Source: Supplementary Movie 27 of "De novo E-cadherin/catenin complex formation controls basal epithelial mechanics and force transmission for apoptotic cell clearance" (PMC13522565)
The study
The authors film the surface epithelium of living zebrafish embryos, which can engulf dying cells, and test what E-cadherin and its partner catenins do in this process.

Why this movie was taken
It follows Myosin II in an embryo in which α-catenin was depleted by morpholino. Left: Myosin II-GFP (tagged regulatory light chain) in the epithelial cross-section plane. Middle: the same signal in the epithelial basal plane. Both are shown in false colour, apparently dark purple for low and orange-yellow for high signal. Right, grey: apoptotic Bax+ cells, carrying a membrane marker (probably Lyn-tdTomato); in comparable experiments these were transplanted from a donor embryo. The printed clock, read as h:min:s, runs from 00:00:00 to 00:42:08, about 30 s per distinct frame. A scale bar is drawn, but its length is not stated in the available text.

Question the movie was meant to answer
With α-catenin depleted, what does Myosin II do over time in the epithelial cells, at the basal plane and in the cross-section plane, where apoptotic cells are present and where they are not?

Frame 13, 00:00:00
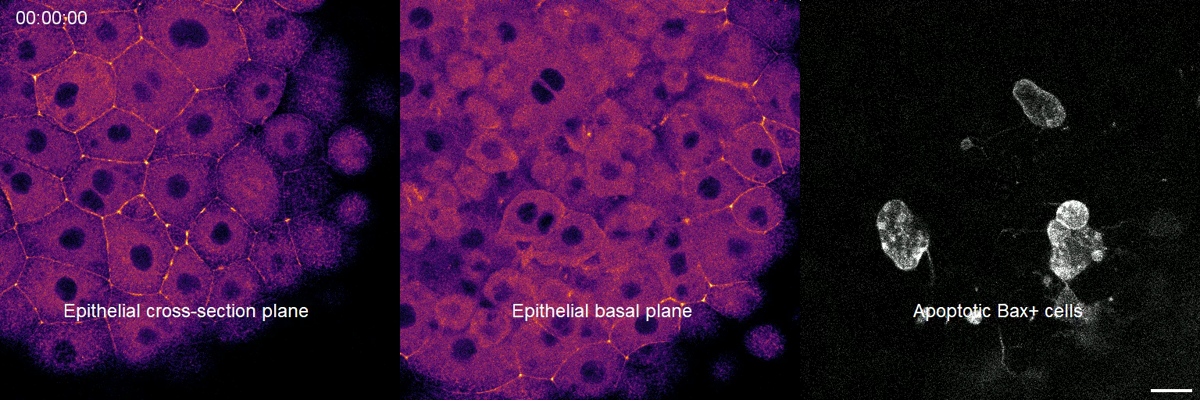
The enveloping layer, the flat surface epithelium of the early zebrafish embryo, covers looser deep cells and, in other work, clears dying neighbours by extending phagocytic cups and actin-rich protrusions from its basal side. Myosin II pulls on actin, both at the junctions that hold the sheet together and at the basal cortex, where it could power or restrain contact with a corpse. α-Catenin normally couples E-cadherin and β-catenin to actin, so depleting it asks whether Myosin II still responds locally to apoptotic cells.

At the start, the epithelial cells keep much of their Myosin II in the cytoplasm, outside the dark nuclei. In the cross-section plane they also carry thin, uneven junctional Myosin II, brightest in beads and at some vertices, so a contractile cortex persists despite the knockdown. Rounded cells at the tissue edge may reflect weakened adhesion, though embryo curvature also matters. The basal plane cuts through epithelial cells and probably rounder deep cells. Its strongest Myosin II structure is a straight band near the tissue edge, beneath a dim rounded cell with no clear nucleus, so it is probably a cytokinetic furrow; other streaks are scattered, and none rings a corpse position. The Bax+ cells are already apoptotic: some are compact bodies, one cluster has rounded blebs and fragments, and thin membrane tethers trail from several. Uptake cannot yet be judged.

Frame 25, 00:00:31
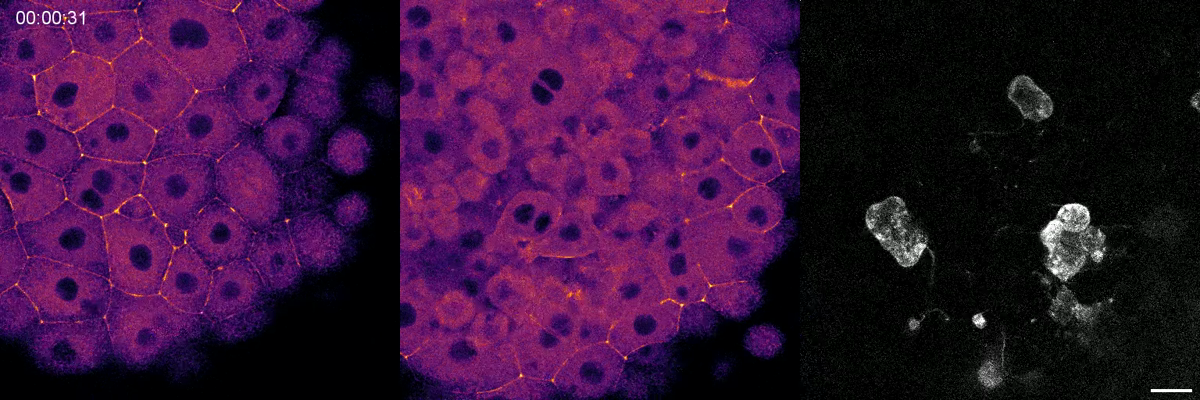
The apoptotic cells are still mechanically active or being pushed around. Within about 30 s the left Bax+ body lengthens and gains a shallow indentation, and the blebbed cluster rearranges its lobes without separating. Their tethers bend but persist. Residual contractility inside the dying cells could do this, as could nudging by neighbouring deep cells or epithelial protrusions, which are not labelled here. None of the large bodies is visibly taken up.

The epithelial junctions keep the same thin, beaded Myosin II, so the sheet's tension-bearing network is steady on this timescale. The brightest basal band is better explained by division than by a corpse: a Myosin II line now crosses the rounded edge cell in the cross-section plane above it, as a cleavage furrow would. Elsewhere basally, a fine line sharpens along the lower border of the cells beside the paired nuclei, and a small patch brightens below it. Neither overlies a large corpse, and no Myosin II ring forms at corpse positions. This basal activity therefore looks unrelated to engulfment so far, although a slight change in the depth sampled could also bring such structures into view.

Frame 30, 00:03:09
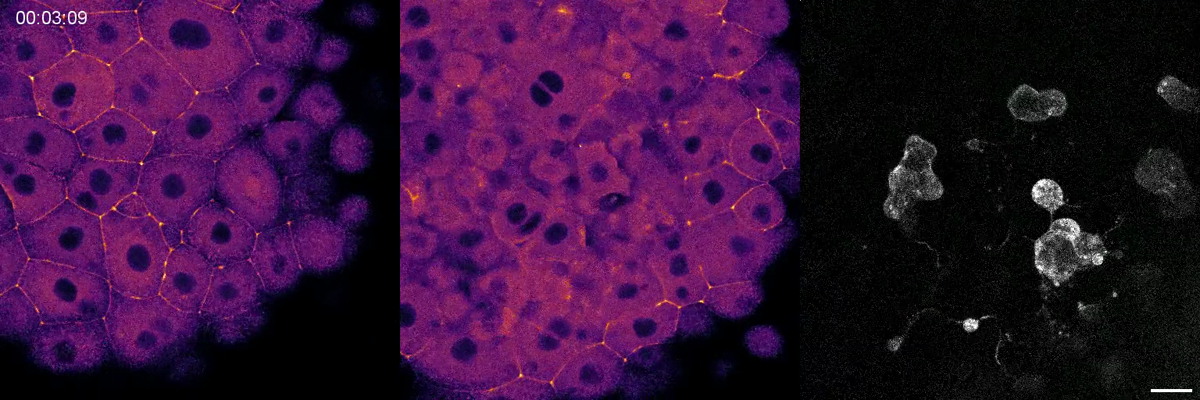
The blebbed Bax+ cell is breaking into apoptotic bodies. Over about two minutes its upper lobe first pinches at the base, then moves off and rounds up, until only a thin membrane thread joins it to the main body. Residual actomyosin contraction in the dying cell probably drives this, although pulling by neighbours could help. The left body bends and becomes lobed while its lower part dims, perhaps by sinking out of the imaged depth, and the upper body becomes two-lobed only at the end. I see no convincing uptake.

The edge cell completes cytokinesis: two rounded cells stand apart by about 00:02:06 and regain dark nuclei by 00:02:38–00:03:09, while the basal Myosin II band between them shortens and begins to curve along one of them. In the rest of the epithelium the junctional network persists with little remodelling, so fragmentation nearby triggers no broad contractile response. Basally, the line below the paired nuclei fades, showing it was transient. A small dark slit with a bright Myosin II edge appears near the separating lobe, but not over it. This could be a local cortical response or merely a gap between cells, and no Myosin II ring surrounds any large corpse.

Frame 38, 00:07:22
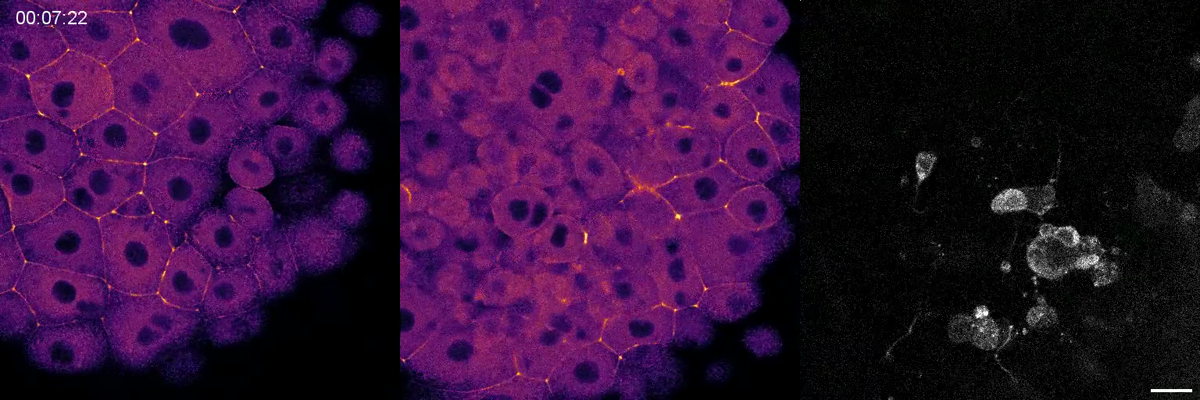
A second rounded cell near the tissue edge divides, and this probably explains the most conspicuous Myosin II change. In the cross-section plane it lacks a clear nucleus, shows a furrow band from about 00:04:12, and has become two rounded daughters by 00:05:47. A basal Myosin II streak appears along the same line at the same time, breaks up, then becomes a star joined to a neighbouring vertex. The separated apoptotic lobe lies near that line too, so a corpse-triggered response is not excluded, but cytokinesis fits the timing and orientation better. A separate short basal bar appears at the edge of the cell beside the paired nuclei by 00:03:41 and keeps brightening. It lies below a short junction seen in cross-section and away from the large corpses, so it is probably the deep part of a cell contact. The remaining junctional network stays steady, and the slit noted earlier is gone.

Meanwhile, the main Bax+ cell pushes out a lower lobe that detaches by 00:06:50, continuing its fragmentation. The upper body moves down against the earlier lobe, which flattens on contact. The left body stretches and fades to a small tethered remnant, more likely because most of it leaves the plane than because it is digested this quickly. No Myosin II ring marks any uptake.

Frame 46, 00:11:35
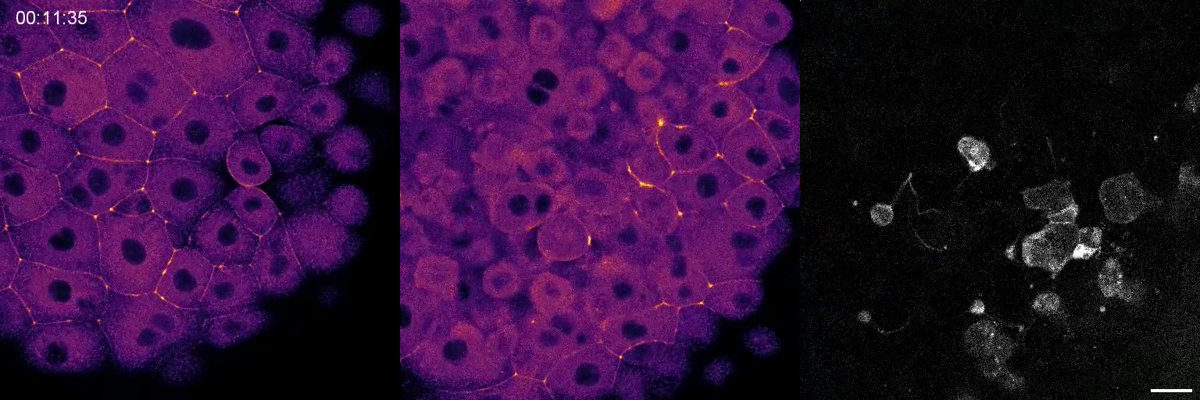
The basal Myosin II star resolves into curved bundles, brightest by 00:11:35, rather than fading. They run along the interface between the two daughters, which have regrown clear nuclei and keep a bright Myosin II line at their contact. The simplest reading is that the daughters are building new cortex and junctions after cytokinesis. However, the arcs also pass close to the edges of the dim Bax+ body and near its tether, so a local response to the corpse remains possible. They form no closed ring, and the epithelial junctions elsewhere hold steady. Another cell enters mitosis: the one beside the paired nuclei loses its dark nucleus between 00:08:25 and 00:08:57 and rounds up, with the short bright basal bar still at its edge. Even with α-catenin depleted, cells therefore round up, and local contractile bundles form and last.

The corpses remain free to move. The bright lobe shed earlier leaves the dim body by about 00:09:28, turns and drifts away, so their contact was temporary. The dim body instead settles against the main cluster, with bright membrane at their interface. Passing deep cells or residual contractility could drive this; I see no convincing uptake.

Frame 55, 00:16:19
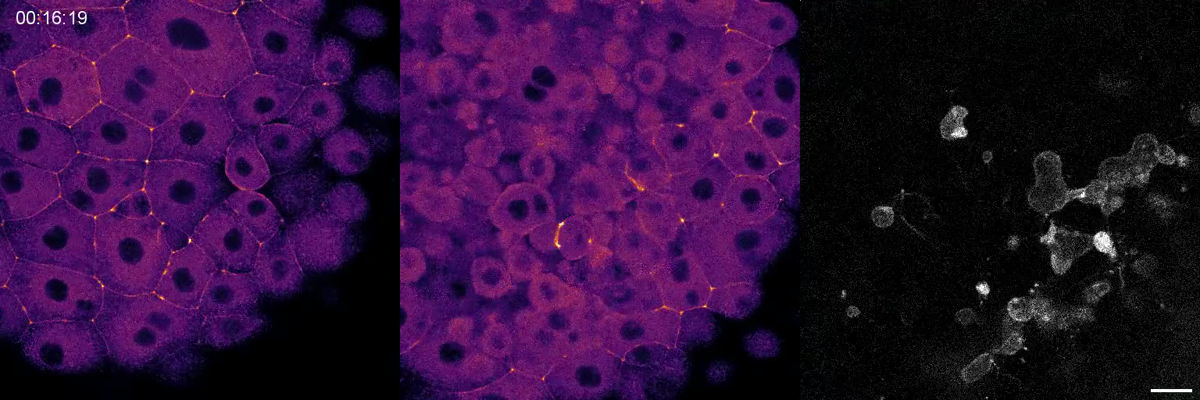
The rounded cell beside the paired nuclei divides, far from any large Bax+ body. Still without a nucleus at 00:15:16, it is crossed by a bright basal Myosin II band at 00:15:48, and by 00:16:19 the band separates two smaller cells. Rounding, loss of the nucleus about seven minutes earlier and a band splitting the cell in two all fit a cytokinetic ring. Strong basal Myosin II assembly thus occurs without a corpse. The basal arcs of the previous division meanwhile fade to a short forked bundle, which fits transient remodelling, although the remnant lies near the dim Bax+ body's edge. The epithelial junctional network changes little.

The Bax+ cells are being drawn out into a branched chain of lobes rather than cleared. The dim body parts from the main cluster but stays joined by a thickened strand to a third corpse, and together they enclose a dark round space by about 00:14:13. An unlabelled deep cell may occupy this space and push them apart, while persistent tethers resist. The third corpse then stretches into a row of lobes, and the shed bright lobe persists as a compact body, so I see no convincing uptake.

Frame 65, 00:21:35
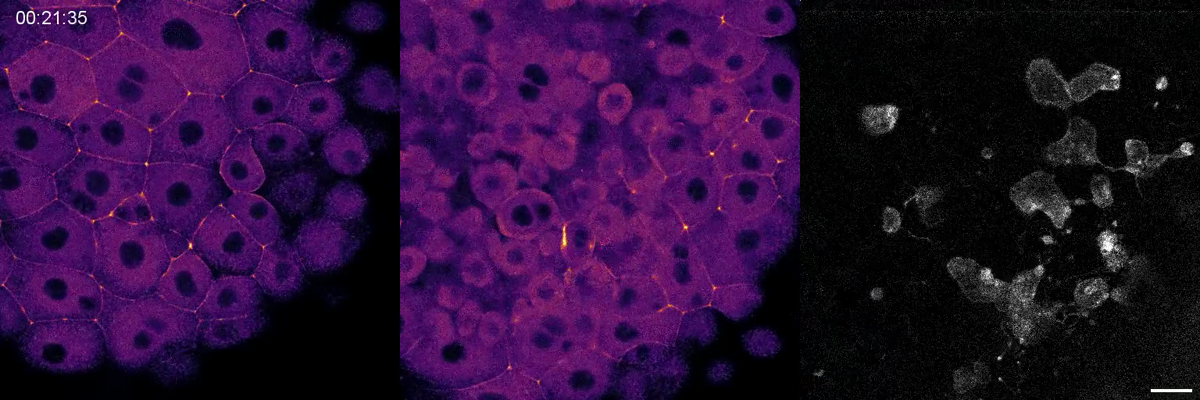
The new contact between the recent daughters beside the paired nuclei keeps and concentrates its Myosin II. By 00:18:57 the daughter on one side has regained a dark nucleus and a thin Myosin II cortex, while its sister is no longer clear in this plane, so division is complete. The former furrow band does not disappear: by 00:21:35 it is a short, bright, straight bar along the daughter's edge, as expected if cytokinetic Myosin II hands over to a new cell contact, though renewed contraction there is possible. The older spot marks the daughter's opposite edge. No large Bax+ body lies beneath the bar. Meanwhile the forked bundle from the edge division fades as the dim corpse moves off, so timing alone cannot separate a corpse response from post-division remodelling there. The upper daughter of that division broadens as if respreading, while the wider junctional network stays steady.

The branched corpse chain loosens. The dim body frees itself, presses flat against a second corpse, then peels off to touch another. Tethers arch around a dark round gap until about 00:20:32, supporting a passing unlabelled cell. The corpses change partners without convincing uptake or a Myosin II ring.

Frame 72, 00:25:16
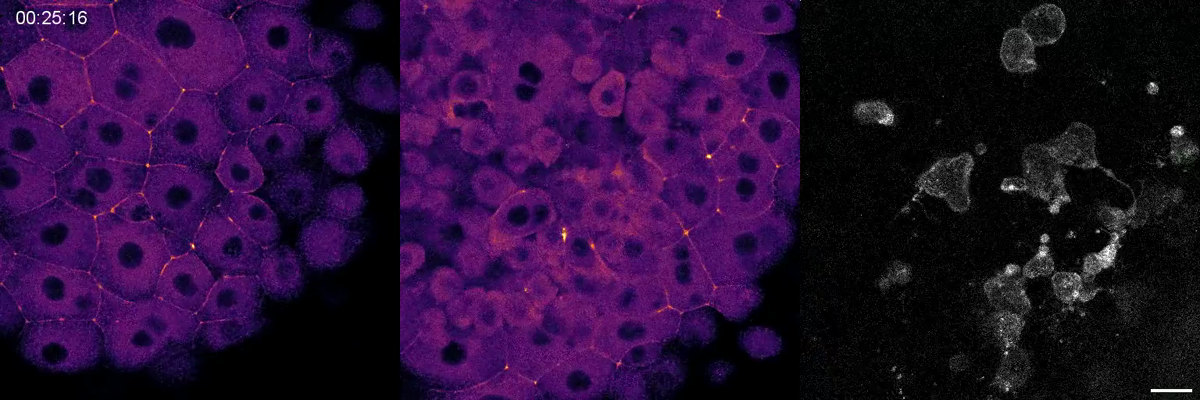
The compact lobe shed earlier from the cluster begins to gather Myosin II around itself. From about 00:24:13 it lies in a dark, GFP-poor pocket in the basal plane, and by 00:25:16 a partial Myosin II rim borders the pocket, 15–25% brighter than its surroundings. No other large corpse keeps such a rim. This could be an early phagocytic cup, but the rim is still open and the cell it belongs to is not resolved.

Elsewhere, the daughter contact beside the paired nuclei keeps its Myosin II bar until about 00:23:42, then shortens to a compact spot by 00:25:16, fitting a maturing or contracting contact. The older Myosin II spot at that daughter's other edge persists, with a faint line running from it. Neither lies over a large Bax+ body. Basal Myosin II also becomes broadly granular across the centre, extending beyond corpse positions; more epithelial basal cortex entering the plane could explain this. The upper daughter of the edge division narrows again, while the surrounding junctional network holds.

The other corpses keep deforming one another. Two large bodies flatten along a shared interface by 00:23:42, while a tether bows around a dark space, probably an unlabelled cell. A newly visible body changes from round to three-cornered. I see no completed uptake.

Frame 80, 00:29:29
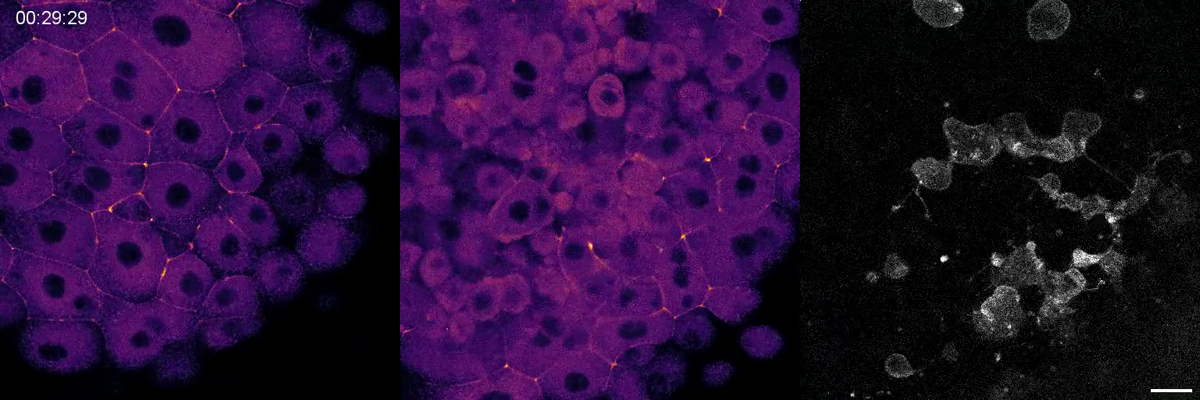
One corpse now shows the movie's first convincing sign of uptake. The Myosin II rim around the compact Bax+ body, the lobe shed about 25 minutes earlier, tightens into a closed ring from about 00:26:51 to 00:27:54, reaching almost 1.5 times its surroundings. The body shrinks and rounds inside it. At 00:28:26, one frame later, the ring has become a solid granular patch and only a faint Bax+ haze remains; the patch then fades. Constriction of a phagocytic cup is the likely explanation; in retinal epithelium, cup closure and internalization need Myosin II (PMC9485704). α-Catenin depletion therefore does not abolish local Myosin II recruitment. However, no new dark vesicle appears in the cross-section plane above, and without an epithelial membrane marker, escape in depth or a squeeze by deep cells remains possible.

Elsewhere the Myosin II spot at the daughter contact dims, while the older spot at that daughter's other edge persists near the corpse cluster, with no ring. Near the upper edge, an epithelial cell loses its nucleus by 00:28:26, probably entering mitosis. Junctional Myosin II stays steady. The three-cornered corpse becomes dumbbell-shaped, then narrows to a thin neck, still unengulfed.

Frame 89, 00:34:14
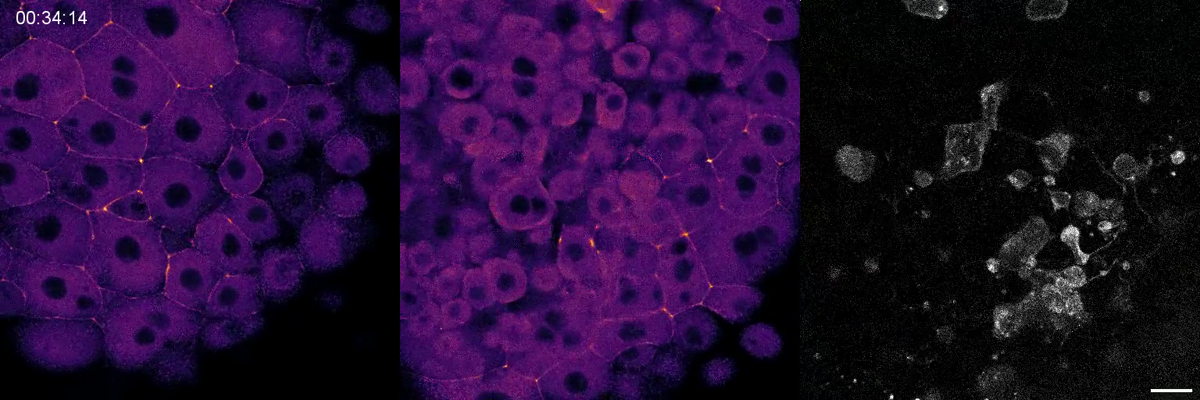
The dying cells keep coming apart without being cleared, and the basal epithelium shows no second uptake event. The small Bax+ body at the end of the upper chain lengthens, and by 00:32:07 its larger part has moved away and rounded up, leaving a small remnant. The dumbbell's neck thins to a thread; one half becomes an upright process on its angular neighbour and the other rounds up. The row of lobes breaks into separate bodies by 00:34:14. The process lies beside a rounded, motile Myosin II-GFP cell, supporting the idea that deep cells help pull or squeeze corpses apart.

Basally, the broad granular Myosin II gives way to rounded cells separated by gaps, so that granularity probably reflected sampled depth. The long-lived spot near the cluster stays bright, more than three times the basal background, and a line brightens along the opposite edge of the same daughter cell at 00:34:14; together they never close into a ring, so they look like cell contacts. In the cross-section plane, a large cell at the lower edge loses its nucleus between 00:29:29 and 00:30:32, probably entering mitosis. One rounded epithelial cell tapers to a teardrop and a small triangular cell has a brighter vertex, but the wider junctional network holds.

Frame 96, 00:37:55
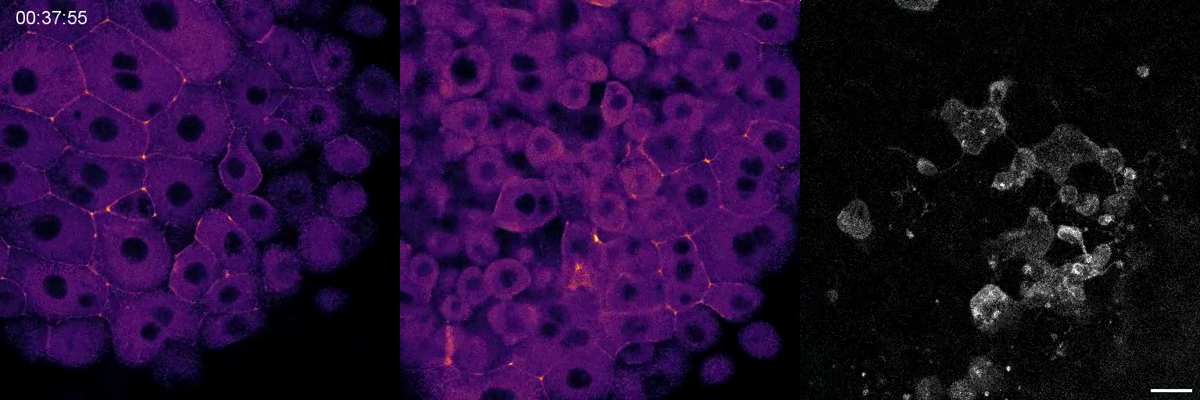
Two epithelial cells at the tissue margin divide, and their furrows account for most of the new Myosin II. Near the upper edge, a cell without a nucleus is crossed by a Myosin II line in both planes at 00:35:48. At the lower edge, the large cell that lost its nucleus earlier develops a band by 00:36:52, in line in the cross-section and basal planes, and is indented by 00:37:55. Both furrows come about seven minutes after the nucleus disappeared, and no large Bax+ body lies along either. Basal Myosin II therefore does not by itself mark engulfment.

One new accumulation does lie next to corpses. A small star-shaped basal mesh flares at 00:37:55, in the gap above a newly rounded Bax+ body and beside a trailing membrane thread. A local epithelial response is plausible, but the mesh does not enclose the corpse, and a single frame cannot distinguish a phagocytic cup from a cortical pulse. The long-lived spot nearby also stays bright.

The Bax+ body rounds up from the lower end of the cluster by 00:36:52. Meanwhile the angular corpse becomes star-shaped, drawing out a tether to a small body, and another corpse spreads among its neighbours. Junctional Myosin II elsewhere holds steady, and I see no completed uptake.

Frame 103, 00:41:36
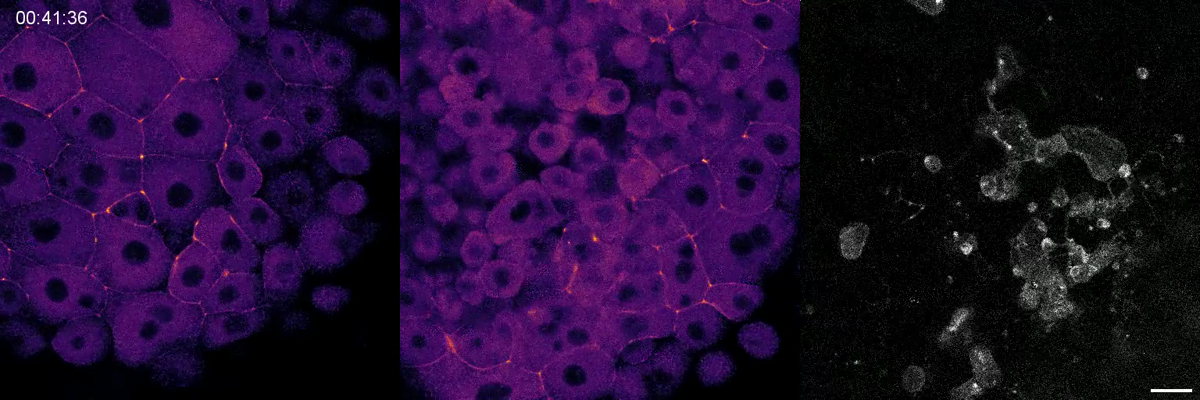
The lower-edge cell completes cytokinesis. Two rounded daughters are separate by 00:38:58 and regain nuclei by about 00:41:04, while the basal Myosin II band between them narrows into a star whose arms run along their borders, repeating what followed the edge division early in the movie. The upper-edge cell also resolves into two nucleated daughters, and a Myosin II star brightens at their contact. These star-and-arc figures thus belong to division.

The basal mesh beside the corpse cluster does not mature into a phagocytic cup. It thins to a streak by 00:38:58 and remains a slanted bar at 00:41:36, while the Bax+ body below it slides away and lengthens, never enclosed. A small Bax+ body later comes near the bar, but no Myosin II ring forms, so a cortical pulse or cell contact now fits better than uptake. The large epithelial cell with paired nuclei loses both at once between 00:38:58 and 00:39:30, probably through nuclear-envelope breakdown on entering mitosis; its junctional Myosin II remains thin and continuous.

Within the cluster, a bright lobe is drawn into branching tethers, and a broad body arches around a dark space, probably an unlabelled cell. Fragmentation continues without convincing uptake.

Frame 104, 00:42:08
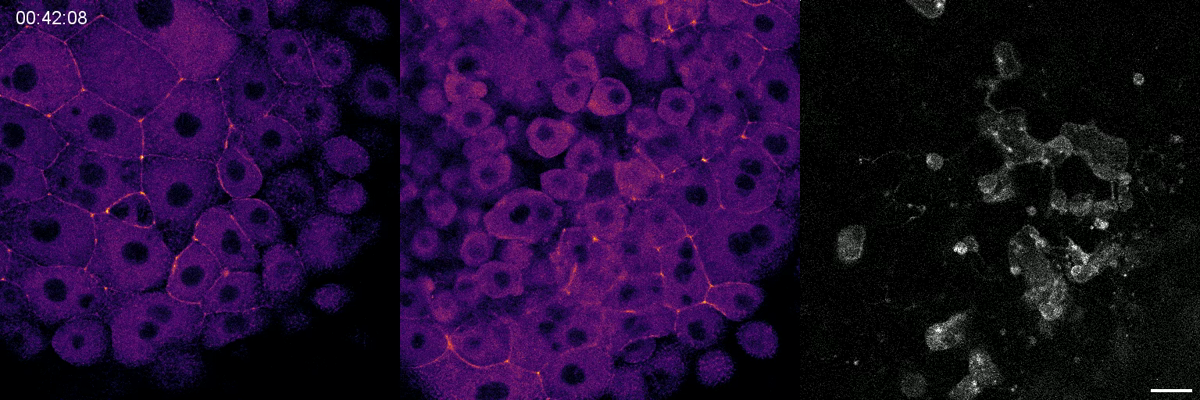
The epithelium ends the movie still dividing, with no response in step with the corpses. Basal Myosin II now forms arcs along both lower-edge daughters, as after the earlier edge division. The long-lived spot and slanted bar persist beside the corpse cluster without forming a ring. The large cell still lacks visible nuclei and shows no furrow; since furrows came about seven minutes after nuclear loss in three other cells here, none is due yet.

The dying cells remain deformed but uncleared. The row of rounded lobes under the arched corpse, already present minutes ago, hangs by thin tethers around a dark space, probably an unlabelled cell. A slender body below the main cluster broadens into a rounded lobe with a tail within about 30 s, fast enough for residual cortical contraction or squeezing by motile neighbours, but not for digestion.

Across the movie, α-catenin-depleted epithelium keeps a thin junctional Myosin II network and can assemble Myosin II basally. GFP signal falls by about 40% in both planes, cytoplasm included, probably from bleaching, so the dimming is not loss from junctions. One basal ring matched a corpse; five other accumulations were division furrows. Most large corpses remained free, though this movie alone cannot show that depletion reduced uptake.

